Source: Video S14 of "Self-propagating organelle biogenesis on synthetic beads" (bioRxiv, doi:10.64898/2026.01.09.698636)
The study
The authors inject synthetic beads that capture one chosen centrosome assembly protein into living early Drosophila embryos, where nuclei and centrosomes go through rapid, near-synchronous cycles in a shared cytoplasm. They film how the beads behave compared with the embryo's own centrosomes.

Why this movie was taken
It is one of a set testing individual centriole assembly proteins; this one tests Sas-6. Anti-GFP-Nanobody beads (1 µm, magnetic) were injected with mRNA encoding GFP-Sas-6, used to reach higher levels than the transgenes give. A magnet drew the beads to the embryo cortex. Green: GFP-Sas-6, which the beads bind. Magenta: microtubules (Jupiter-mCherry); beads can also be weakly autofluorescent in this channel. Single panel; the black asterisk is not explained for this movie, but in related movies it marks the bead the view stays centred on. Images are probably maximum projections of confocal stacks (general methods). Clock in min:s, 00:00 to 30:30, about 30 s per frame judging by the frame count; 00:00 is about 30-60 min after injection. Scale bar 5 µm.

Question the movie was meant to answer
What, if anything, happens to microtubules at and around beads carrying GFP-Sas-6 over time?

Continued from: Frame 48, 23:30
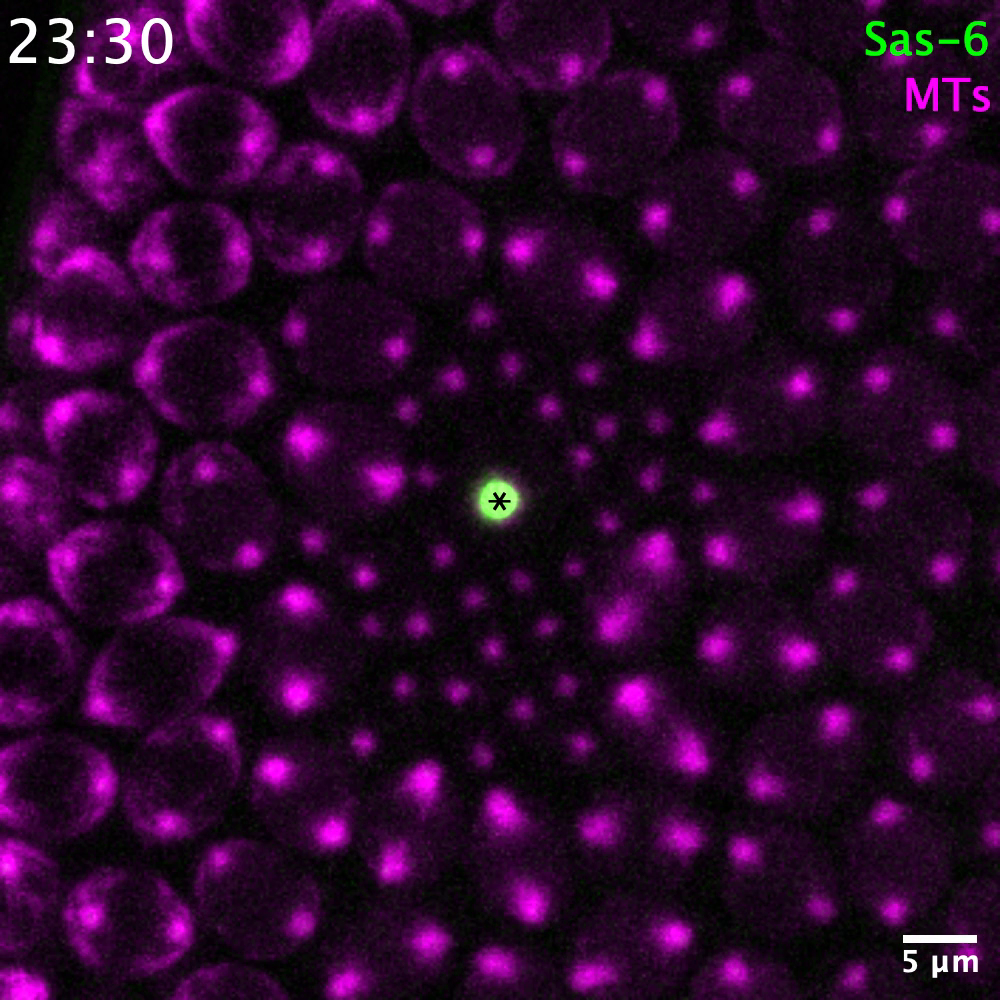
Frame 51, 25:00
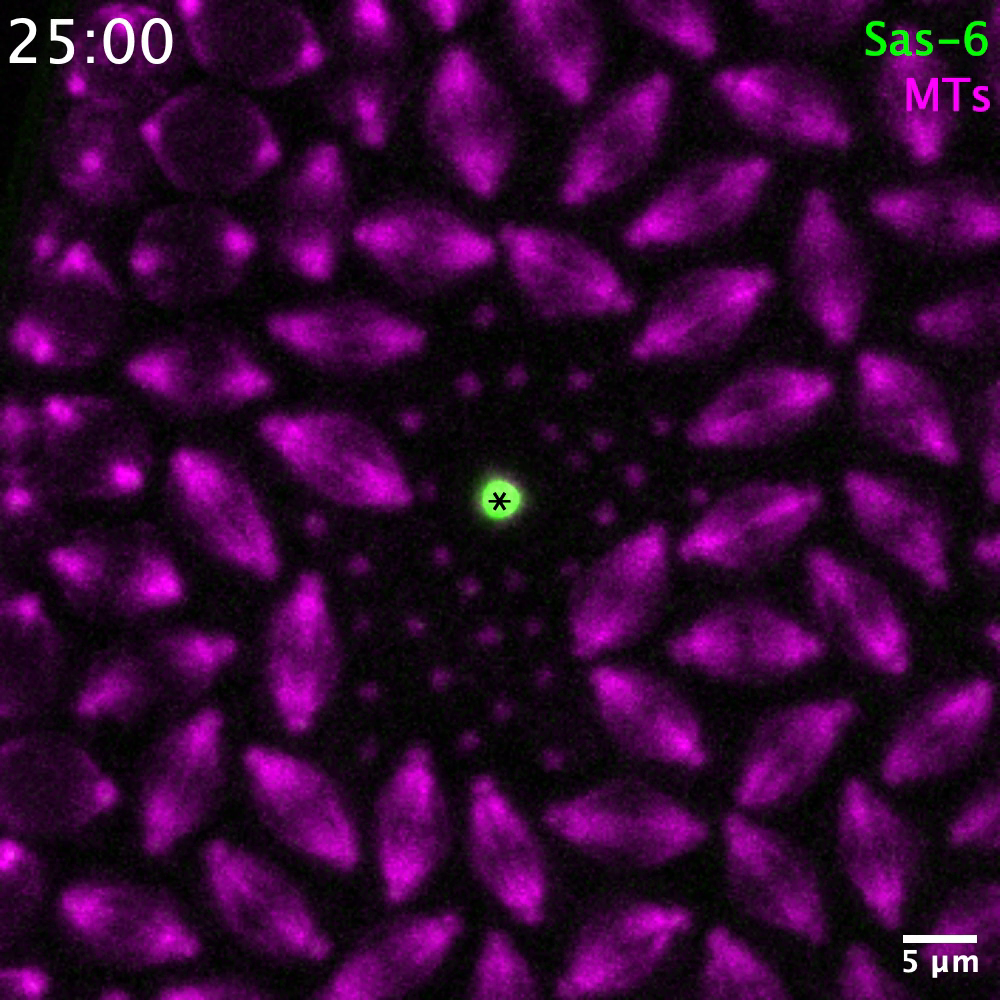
The embryo's nuclei complete spindle assembly in a wave that starts at the spindle-free zone. Nuclei bordering the zone are mostly bipolar by 24:00, those farther right fill in by 24:30, and the left follows about one nuclear row per 30 s. By 25:00 most spindles are about 10-11 µm long, with visible bundles. The left-edge nuclei remain round with paired asters, and their rims are only now thinning. This outward order supports Cdk1 activation beginning near the zone, where few nuclei share the cytoplasm, although Cdk1 is not imaged.

About 30 free centrosomes remain single, dim further and build no spindle. One, which emerged beside the bead in the last interphase, lies within 1-2 µm of a spindle pole yet stays small and separate. The cue that strengthens native poles therefore probably acts over a very short range, or only on centrosomes engaged with chromatin-driven microtubules.

The marked bead keeps its GFP-Sas-6 and tight halo without rays. By 25:00 Jupiter falls to cytoplasmic level within about 3 µm of its centre, so its array is off; the signal left on the bead itself may include autofluorescence.

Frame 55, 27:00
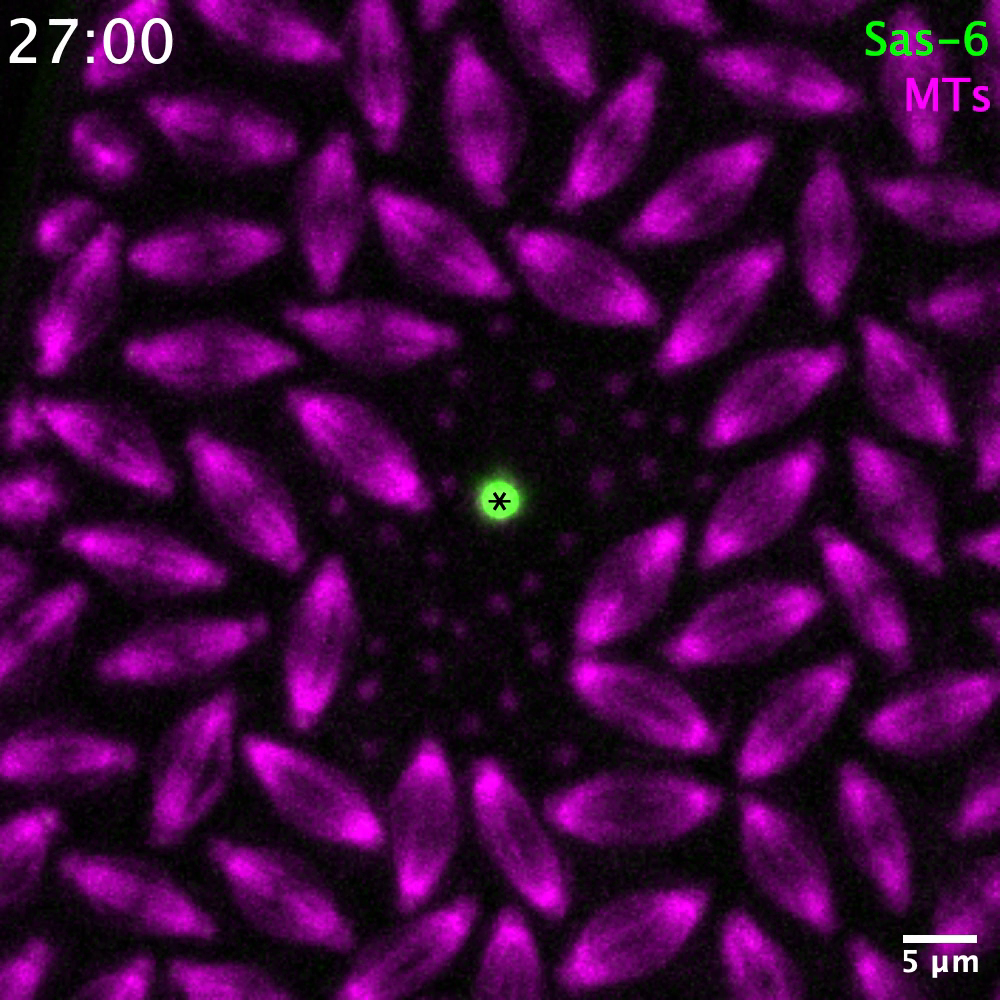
The embryo's nuclei all reach a metaphase-like state as the mitotic wave finishes. The last left-edge nuclei, still round at 25:00, lose their rims and fill with microtubules by about 26:00, so their lag lasted only about a minute. Older spindles lengthen slowly, from roughly 10.5-11.5 to 12 µm, and their poles brighten. Several now show bundles flanking a darker middle, probably where unlabelled chromosomes displace microtubules. No midzone or pole detachment is evident, so anaphase has not clearly begun.

The roughly 30 free centrosomes remain single, dim foci and build no spindles, as in the previous mitosis. Duplication has thus added poles to the cytoplasm without giving it any means to assemble spindles.

The marked bead keeps its GFP-Sas-6 and tight halo, without rays. A neighbouring spindle pole drifts to about 5 µm from it, yet no microtubules bend toward the bead. Captured Sas-6 therefore does not make it a detectable microtubule-organising centre at this stage.

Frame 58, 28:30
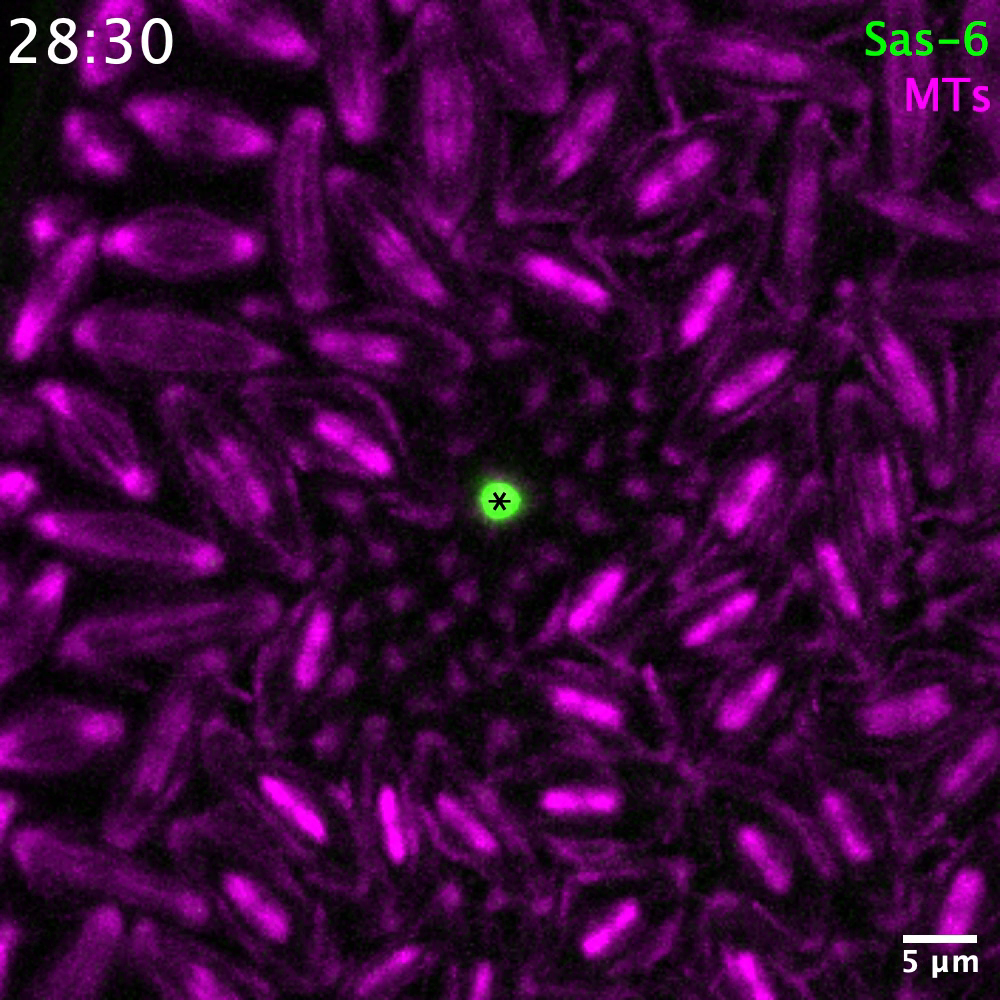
The embryo's nuclei leave metaphase in a wave that starts below and to the lower right of the spindle-free zone. There the spindles lengthen from about 10.5 to 12.5 µm by 27:30, and by 28:00 some lose their pole-to-pole outline. By 28:30 most nuclei bordering the zone and to its right have bright midzone bundles about 5 µm long, amid long, curving astral microtubules. Farther left, spindles are still elongating, and some at the edge keep a metaphase shape with bright poles. Exit thus roughly follows the order of entry, outward from the zone, so cyclin destruction probably spreads as Cdk1 activation did.

The roughly 30 free centrosomes brighten and broaden by 28:30, but remain single and form no midzones. Falling Cdk1 activity probably restores their astral growth, as in the previous cycle.

The marked bead keeps its GFP-Sas-6 without a clear aster while these centrosomes recover around it. Strands 5-6 µm to its left do not converge on it, so they probably belong to neighbouring asters.

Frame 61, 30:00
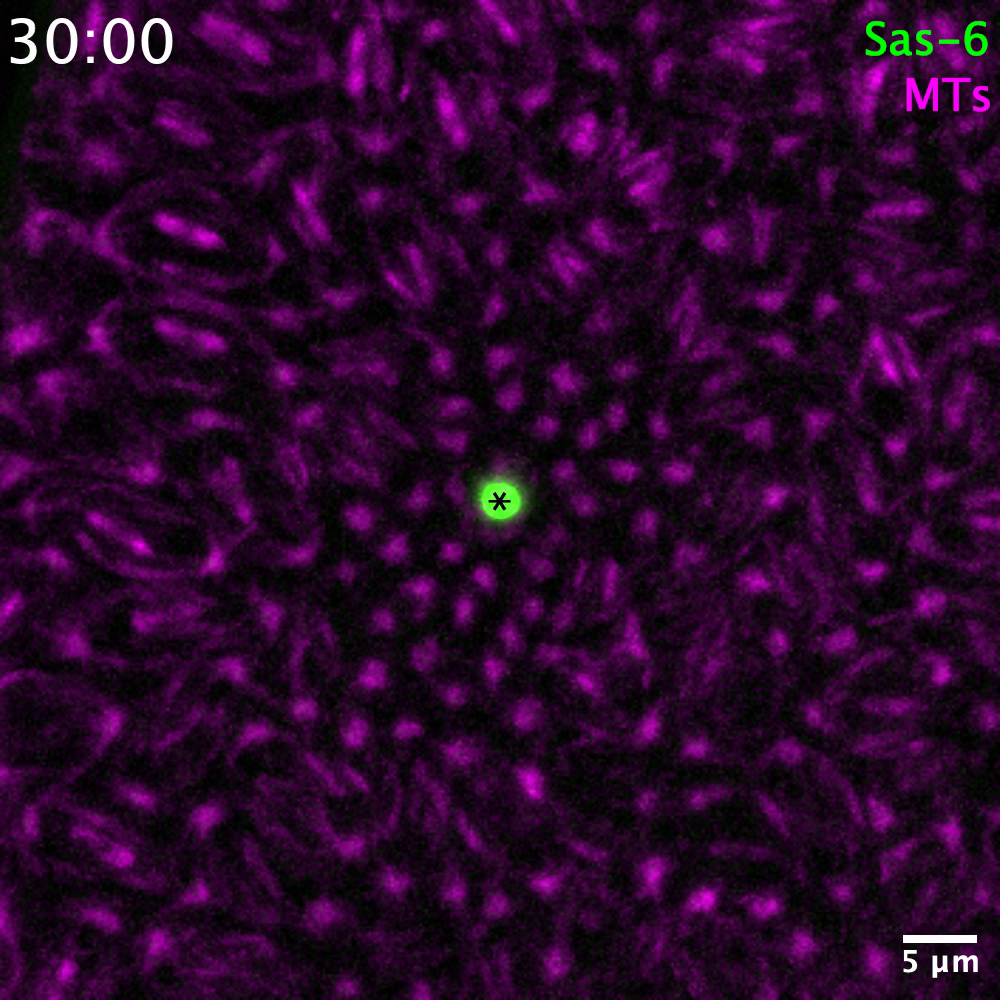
The embryo completes telophase and dismantles its central spindles, outward from the spindle-free zone. Below and to the right of it, midzone bundles splay into separate strands by 29:00-29:30 and are mostly gone by 30:00. Left-edge spindles, still metaphase-like at 28:30, reach short midzones by about 29:30, and several keep bundles 4-5 µm long, with astral microtubules arcing around dark spaces where daughter nuclei are probably re-forming. Loss of midzone crosslinking thus follows the same wave as mitotic entry, while native centrosomes contract into compact foci.

The free centrosomes brighten and sharpen steadily, and some elongate, perhaps starting to separate, though few are clearly doubled. A second spindle-free recovery supports control by the shared cytoplasmic cycle.

The marked bead rebuilds a microtubule cloud: from 29:00 Jupiter around it climbs, and by 30:00 a patchy haze reaches about 3 µm, more than twice the level in open cytoplasm. Its return at a second mitotic exit shows that the bead's organising activity follows the cell cycle. It is weaker than at the previous exit, partly because Jupiter has dimmed across the embryo, and remains less compact than the centrosomes around it.

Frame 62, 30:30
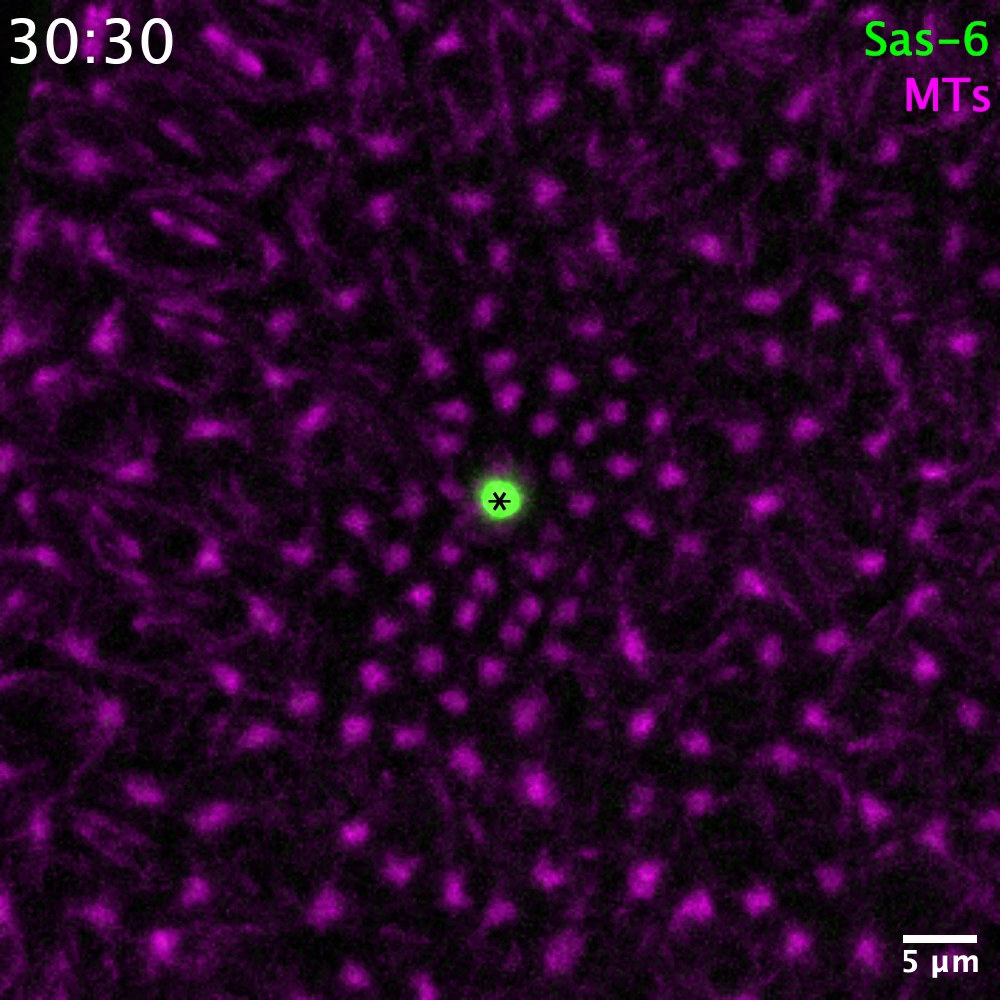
The embryo enters interphase as its last central spindles come apart. To the right of the spindle-free zone, the midzone bundles still present at 30:00 are reduced to faint strands within 30 s, while the upper left edge, last to exit, keeps one clear bundle and a few thinning ones. Native asters become compact foci as the long astral arcs recede. Most are still single, with some elongated, so visible pair separation has barely begun.

The free centrosomes sharpen in step and stay mostly single, showing again that they follow the cytoplasmic cycle without spindles.

The marked bead keeps its GFP-Sas-6 and its regrowing microtubule cloud, densest on the upper side. A dim focus about 3.5 µm away is probably one of the two particles that emerged beside it in the last interphase and has drifted back; no new compact focus has left the bead yet. Across two mitotic exits this bead has twice rebuilt a diffuse microtubule array, and in one interphase two centrosome-like foci emerged from it, whereas the other beads gave no lasting array. Sas-6 capture can therefore switch on microtubule organisation, but not on every bead.

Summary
The syncytial embryo cycles its nuclei and centrosomes in shared cytoplasm. It leaves one mitosis by about 01:00, then passes through two more. Interphase centrosome pairs separate around growing spaces that are probably nuclei. Spindles form at 07:00-08:30 and 23:30-26:00, and anaphase and telophase follow at 10:30-13:30 and 27:30-30:30. Falling Cdk1 activity then probably lets astral microtubules regrow.

The marked GFP-Sas-6 bead follows the same cycle. It carries a diffuse microtubule array in early interphase (by 02:30-04:00), loses it by mitosis, rebuilds it from 11:00 to about 4 µm (12:30-16:00), loses it again by 23:30, and starts to rebuild it from 29:00. From 13:30 to 16:30 two compact foci emerge from this array and move away.

Around the bead lies a zone of centrosomes without spindles, probably lacking nuclei. They shrink in mitosis, regrow at exit, then split, rising from 14 (07:30) to about 30 (23:30). Native centrosomes beside nuclei instead brighten sharply and build spindles, so mitotic strengthening probably needs a local nuclear or chromatin cue.

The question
Largely answered for the marked bead: it organises microtubules in a cell-cycle-dependent way. At 12:00-16:00 Jupiter just outside the bead is four to six times the level in nearby cytoplasm, with no centrosome within about 6 µm when the array first forms; in metaphase it falls to near cytoplasmic level. A GFP-Plk4 bead filmed in the same study shows no such cyclic cloud, only a brief rise when an embryonic centrosome touches it, so bead autofluorescence does not explain the array. The bead forms no spindle and no compact centrosome-like focus of its own.

It also probably generates centrosome-like particles. Two foci condensed inside its array, on opposite sides and at different times, where none had been visible. Their missing GFP signal does not exclude this, since native centrosomes show none either.

Limits: the other Sas-6 beads stayed bare or borrowed a native centrosome, and one active bead is shown. Centriole and γ-tubulin markers are absent, and a centrosome rising from below is not excluded.

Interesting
1. Sas-6 alone, concentrated on a surface, may seed centrosome-like particles. In other work, moderate overexpression of Sas-6 without Ana2 formed no microtubule-organising particles in fly eggs (PMC7328145), so local density may be what matters. The two new foci did not split during this movie while older free centrosomes did, as if they must first mature. The array is clear; release is likely, from one interphase of one bead, and none was seen in the interphase before. Tracking a centriole marker from the bead surface, with Plk4 or Ana2 depletion and electron microscopy, would test it.

2. Free centrosomes multiply without spindles but dim when native poles brighten, even one within 1-2 µm of a pole (25:00). Duplication and mitotic strengthening may thus be controlled separately. The behaviour is clear; the absence of nuclei is inferred. DNA, Cnn and γ-tubulin labels, and Ran-GTP perturbation, would test the cause.

3. Mitotic order changes: the left leads first, then the border of the spindle-free zone, with the left edge last. Fewer nuclei per cytoplasm, or the added centrosomes, may speed Cdk1 activation there. The change is clear, its cause speculative. A Cdk1 biosensor, with centrosome ablation or locally altered nuclear density, could separate these explanations.

